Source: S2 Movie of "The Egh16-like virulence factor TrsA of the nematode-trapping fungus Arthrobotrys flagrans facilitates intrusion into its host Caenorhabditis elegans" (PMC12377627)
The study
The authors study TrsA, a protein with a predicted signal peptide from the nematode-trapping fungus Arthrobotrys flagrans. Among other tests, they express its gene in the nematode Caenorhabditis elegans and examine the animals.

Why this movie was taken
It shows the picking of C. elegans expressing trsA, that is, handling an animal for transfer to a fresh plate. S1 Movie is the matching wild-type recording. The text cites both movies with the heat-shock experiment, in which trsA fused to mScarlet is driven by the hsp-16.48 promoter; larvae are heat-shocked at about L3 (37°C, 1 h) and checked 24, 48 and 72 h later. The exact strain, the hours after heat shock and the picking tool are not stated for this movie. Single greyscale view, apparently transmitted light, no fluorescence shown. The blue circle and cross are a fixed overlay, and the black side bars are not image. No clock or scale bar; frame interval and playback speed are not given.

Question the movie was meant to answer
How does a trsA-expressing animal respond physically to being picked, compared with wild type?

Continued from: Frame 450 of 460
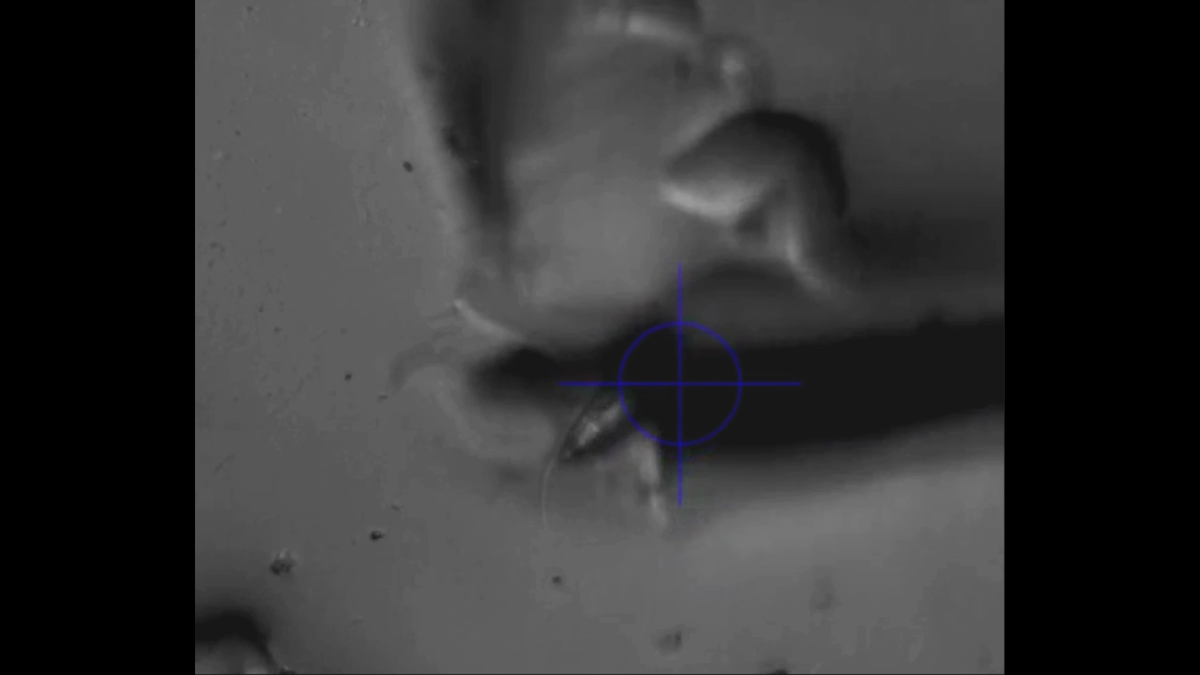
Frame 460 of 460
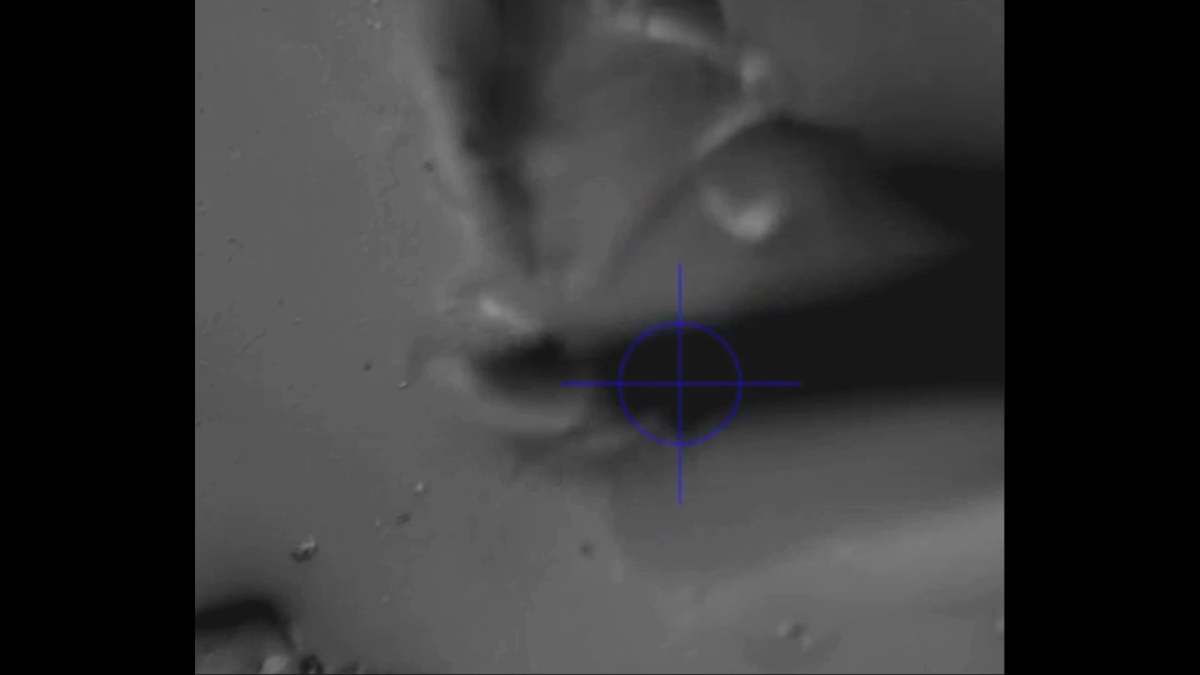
The large animal ends the movie being pressed down with the agar, with no visible attempt to escape. Its granule-packed tapered limb, the fine filament and narrow lined neighbour blur first, then vanish under or beside the pick by frame 455, without an escape bend. Nearby debris shifts toward the pick as they fade, so the sinking surface probably carries them out of focus. From frame 457 the pick almost holds, but a weak pull beneath it would be hidden.

The dark patch at the pick's tip and its pale border persist without visibly spreading. They fit a wet groove better than leaking contents, but the hidden body wall cannot be judged, so neither an intact wall nor a rupture is shown at the end.

Across the movie, the most consistent result is the lack of any escape, even during releases, when the limbs at most crept together or drew in slowly. Weak muscle, failed touch signalling or death still fit. In the wild-type recording, slender animals crawl throughout and one slides off the pick and crawls away, but it is much thinner than this adult, so the contrast cannot yet be pinned on TrsA. No completed lift or later recovery is shown.

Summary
A nematode's body-wall muscle works against internal pressure held by its cuticle, and touch neurons normally turn contact into withdrawal. Here the large animal behaved mostly as a passive load. It began short and broad (frame 1); its ends parted as it was first tilted, one running into a tail-like filament (frames 92-94), and two limb ends (frame 160) and a clear slit (by frame 241) confirmed a hairpin fold. A surface bulge moved before contact (by frame 60), possibly because of a larva.

From about frame 96, the pick pushed, swept and pressed the animal, which pivoted, skewed and was carried with the agar. No travelling bend or withdrawal appeared, even during releases. In three of these the limbs crept together or drew in slowly (about 116-146, 213-239 and 418-444), and a fourth drawing-in (263-296) sped up as the pick returned; at 354-364 nothing moved. Nearby slender worms moved early on.

The exposed wall stayed filled until about frame 324, when a waist and uneven edge formed. These later softened, and a smooth, granule-packed bend reappeared (frames 400-411). Angular shapes at frame 414 resolved largely into two separate forms. At frame 460 the animal was hidden beneath the pick.

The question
This movie answers partly. The large animal deforms passively and makes no visible escape, most clearly when released (frames 119-150, 213-239, 354-364 and 418-444). Its only unforced movement is slow limb closing or drawing-in, which recoil, wet film or relaxing agar could cause. Its wall withstands much of the early handling. Later deformation (frames 374, 399 and 414) raises possible creasing, pressure loss or tearing, but smooth, filled parts reappear and no spreading contents are seen, so rupture is not shown. No completed lift is shown.

In the wild-type recording (S1 Movie), slender animals crawl with travelling bends; the longest of them disappears with the pick, and a similar animal later slides off it and crawls away intact. That is a clear contrast in behaviour, but the wild-type animal is much thinner and probably younger, and only one animal of each kind is handled. I therefore cannot separate TrsA from stage, heat shock, age, death, adhesion or repeated handling. Weak muscle and failed touch signalling remain possible.

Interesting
1. *No escape, only slow drawing-in.* The limbs close or retract after several releases, the last by more than a quarter of the exposed limb while the agar nearby stays fixed (frames 418-444). Paralysis, death or lost touch response could explain the missing escape; recoil, film tension or a weak contraction could explain the creep. I am confident of both observations, not their causes. Pharyngeal pumping, gentle and harsh touch assays, muscle and touch-neuron calcium imaging, and the same handling of killed animals, with heat-shocked controls, would separate them.

2. *Softened or sticky body wall.* Temporary wrinkles (frame 191), the waist (frame 374) and the tail apparently anchored to agar suggest low internal pressure, altered cuticle or surface adhesion. Internal pressure is reported to dominate worm stiffness (PMC10978802), so lost pressure would soften the animal. My confidence is low because the wet agar also deforms. Indentation stiffness, cuticle collagen reporters, dye permeability and detachment force could test this.

3. *Larvae beside an inert adult.* Slender worms move along its flank and ends (frames 111-160), and the early bulge and nearby internal texture shift before any contact. They may be its progeny, even from internal hatching, or simply neighbours sheltering in the moisture film; larvae also lie along an adult in the wild-type recording. I am fairly sure of their movement but unsure of origin. Earlier time-lapse, imaging of the uterus and TrsA-mScarlet scoring in both generations would help.

